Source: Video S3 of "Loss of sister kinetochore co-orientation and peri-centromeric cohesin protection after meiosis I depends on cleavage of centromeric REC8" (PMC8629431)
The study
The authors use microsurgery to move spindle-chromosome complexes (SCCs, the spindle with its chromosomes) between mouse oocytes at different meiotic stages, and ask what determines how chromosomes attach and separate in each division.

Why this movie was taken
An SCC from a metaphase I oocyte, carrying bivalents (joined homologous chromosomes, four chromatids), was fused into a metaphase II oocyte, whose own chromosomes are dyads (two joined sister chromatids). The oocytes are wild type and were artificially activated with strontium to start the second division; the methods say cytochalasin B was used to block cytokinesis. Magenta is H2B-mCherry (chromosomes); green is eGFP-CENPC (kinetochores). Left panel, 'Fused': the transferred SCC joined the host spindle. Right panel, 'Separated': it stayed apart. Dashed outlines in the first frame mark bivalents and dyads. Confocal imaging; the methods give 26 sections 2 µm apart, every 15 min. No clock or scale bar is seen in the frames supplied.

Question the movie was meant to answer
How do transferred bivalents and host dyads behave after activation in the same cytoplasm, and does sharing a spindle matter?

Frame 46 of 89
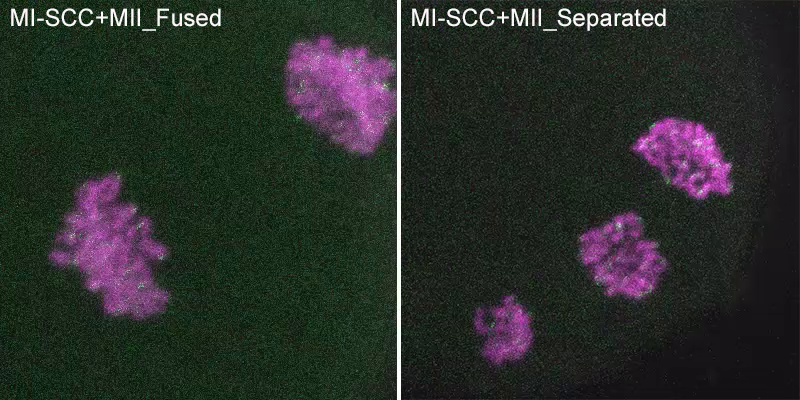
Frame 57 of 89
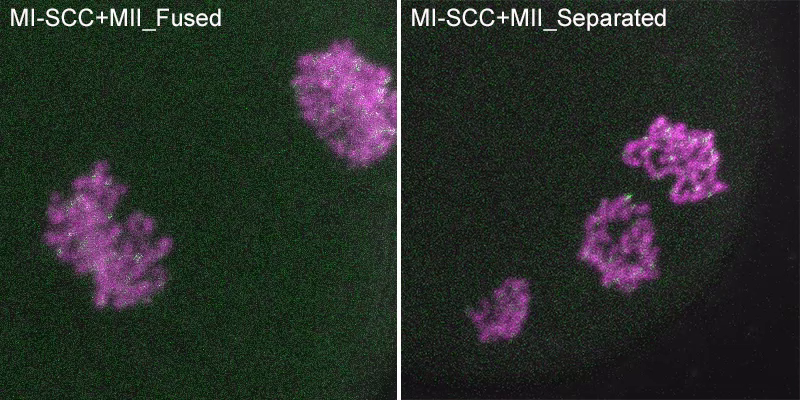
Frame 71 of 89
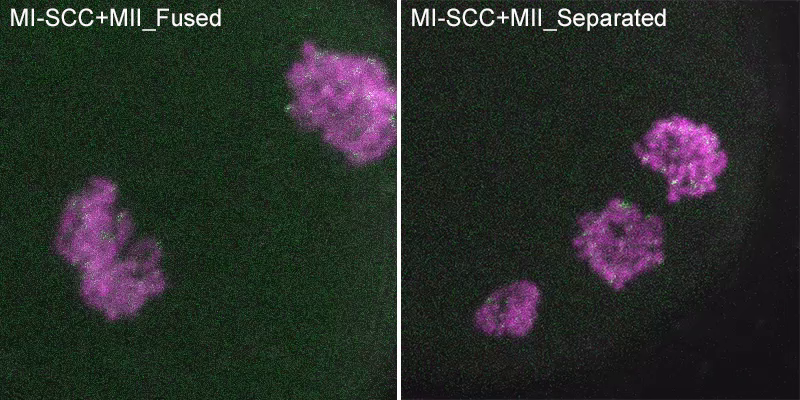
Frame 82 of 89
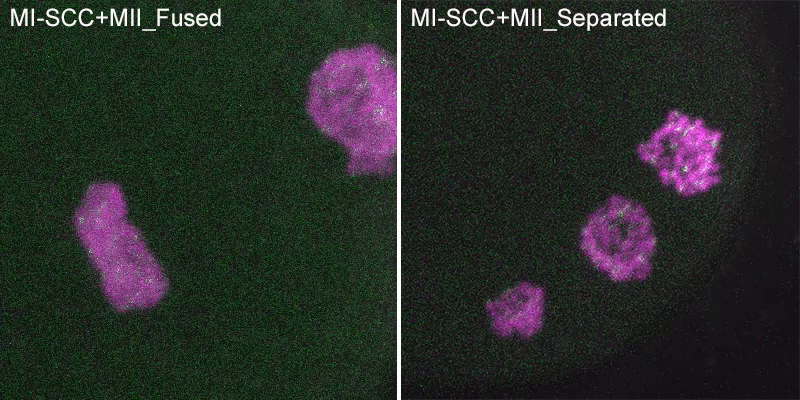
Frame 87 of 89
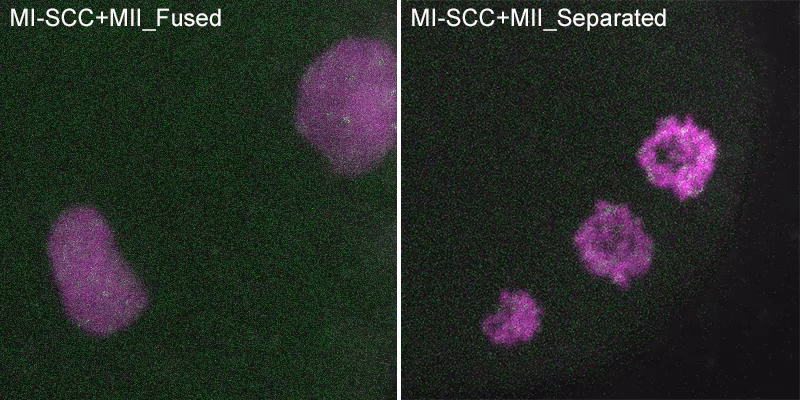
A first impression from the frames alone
Segregated chromosomes stay condensed and take up rings in the Separated oocyte while the Fused oocyte forms probable nuclei: delayed exit or a metaphase III-like state?. Seen: both oocytes are in anaphase by frame 31. By frame 87 the two Fused masses are smooth, swollen and dim, with few eGFP-CENPC spots. The three Separated groups stay knobby and bright with visible eGFP-CENPC, and the bivalent-derived ones become hollow rings (frames 62-87) that get no closer to a nucleus. Known: weakly activated mouse oocytes can complete anaphase II and then return to a condensed metaphase III-like arrest instead of interphase. Inference: the earlier notes treated this as a lag. A re-arrest, with chromosomes arranged round new or remnant spindles, is an alternative. Transferred dyads with intact centromeric cohesion could in principle biorient on such a spindle, while single chromatids could not. There is one oocyte of each kind, so spindle sharing cannot be named as the cause.

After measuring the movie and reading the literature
One transferred oocyte forms nuclei later than another
After activation, the one oocyte whose two spindles fused makes smooth nucleus-like masses in the last two time points, while the one oocyte with two separate spindles still has visible chromosomes that are slowly becoming smoother and rounder; the film ends too early to tell a delay from a halt.

What would decide this cannot be tested here: the film ends before the Separated oocyte's fate is seen, no spindle, nuclear-envelope or CDK1 marker is present, and there is one oocyte of each kind.

Both oocytes carry an extra spindle, were activated with strontium and are in anaphase in the same time step. The reader saw the Fused oocyte make probable nuclei while the Separated one kept condensed chromosomes in rings, and proposed a metaphase III-like state.

The contrast is real but narrow. There are 18 distinct time points, 15 min apart, ending at 276-278 min. Both Fused masses stay knobby to 246 min, smooth and shrink at 261 min, and swell at 276 min. The three visible Separated groups remain knobby. The oocytes differ for two time points.

The claim that Separated groups get no closer to a nucleus is not upheld. In 3 of 3, H2B texture falls 20-28% from 141-143 to 278 min and area is smallest at the end; CENPC contrast drops at the last step in 2 of 3. Bleaching is unlikely, since mean H2B holds; defocus is not excluded. Against my reading, CENPC spot counts hardly change, and the Fused masses showed little gradual smoothing before their abrupt change, so the two paths are not shown to be the same. The dyad-derived ring is present by 128 min and later fills in; one bivalent-derived ring is clearest at the end.

Video S5 shows two other strontium-activated oocytes. One, in anaphase at 111 min, smooths gradually, is smooth at about 260-280 min and nuclear at about 330 min. The other is knobby at about 250 min and swells only from about 540 min. Genotype and handling differ, but Video S3 clearly ends within the range of normal waiting. True re-entry after meiosis I shows scattering and plates; the Separated groups show neither. This is not decisive, since a polar view could hide a plate and late plates also have low texture.

The paper's stills stop at 156-158 min and its curves cover anaphase entry only. It reports segregation in 12/13 Fused and 12/26 Separated oocytes. A wait between anaphase II and nuclei is known, and metaphase III-like arrest after abortive activation is known.

Conclusion: a truncated difference in exit timing is the best reading (about 70%), re-arrest about 15%, telophase-like arrest about 9%. Spindle sharing cannot be named as cause. Interest is low.

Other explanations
1) Metaphase III-like re-arrest (about 15%). For: 3 of 3 visible groups keep condensed, CENPC-positive chromosomes 165 min after anaphase; known after abortive activation (PMC4440248). Against: after meiosis I in mmc2 and mmc5 (2 oocyte panels measured) chromosomes scatter or individualise and re-form plates (mmc5 panel 1 texture 0.16-0.19 before, 0.26-0.30 at frames 103-133, solidity 0.66-0.74). Separated texture falls, and the groups end round (aspect ratio 1.06-1.24, solidity 0.92-0.94; solidity ranged 0.85-0.96 on the way). Not decisive: mmc2's later plates also reach low texture (0.16-0.18), a round projection could be a plate seen from a pole, and meiosis I chromosomes differ in shape.
2) Stable telophase-like arrest without a new spindle (about 9%). For: compact groups that stay in place. Against: continued smoothing. No marker.
3) Spindle sharing or chromosome load as the specific cause (about 4%). For: the paper suggests lower cytoplasm/chromosome ratio delays activation, and fewer Separated than Fused oocytes segregate (12/26 against 12/13). Against: both oocytes carry both SCCs and enter anaphase in the same step; n = 1 each.
4) Display, zoom or focus producing the whole contrast (about 2%). Against: abrupt change with swelling within the Fused panel alone; negligible saturation.

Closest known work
Nearest: PMC4440248 (opened, matched passages), review of egg ageing: exit from MII and arrest at a metaphase III-like stage without pronuclei, mainly rat. Same: condensed chromosomes after activation without nuclei. Differs: spontaneous activation, incomplete polar body, scattered chromosomes; here groups stay compact. What is left as new is only one transferred oocyte seen lagging another after a shared anaphase time.
PMC4058113 (opened, matched passages): MAPK stays high longer than MPF in mouse eggs and inactivates around pronuclear formation. Same: a wait between anaphase II and nuclei. Differs: fertilization, no transferred spindles.
PMC12040968 (opened, matched passages): 10 mM strontium plus 5 ug/ml cytochalasin B, all 46 surviving mouse oocytes activated, pronuclei scored at 6-7 h. Same: drugs. Differs: unmanipulated oocytes, scored after Video S3 ends. Its 46/46 speaks against frequent re-arrest in unmanipulated oocytes.
PMC6310882 (abstract only): in vitro matured mouse oocytes respond poorly to strontium; this could favour either delay or weak activation.
PMC1794241 (opened, no matching passage). No primary mouse metaphase III paper was found in the searches.

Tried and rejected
Absolute texture and size across panels: rejected, zoom differs. Ring hollowness as a time marker: fluctuates, no common late onset. CENPC spot number as an exit marker in Separated: nearly flat. Equating Separated smoothing with the Fused path: rejected, as Fused showed little gradual decline before its abrupt change. Texture alone as a marker of re-entry: rejected, mmc2's late plates are low. mmc7 as a control: frames viewed show no anaphase II activation. 89 frames as 89 samples: rejected. First segmentation was redone because its output was cut. Searches for mouse metaphase III gave no primary paper.

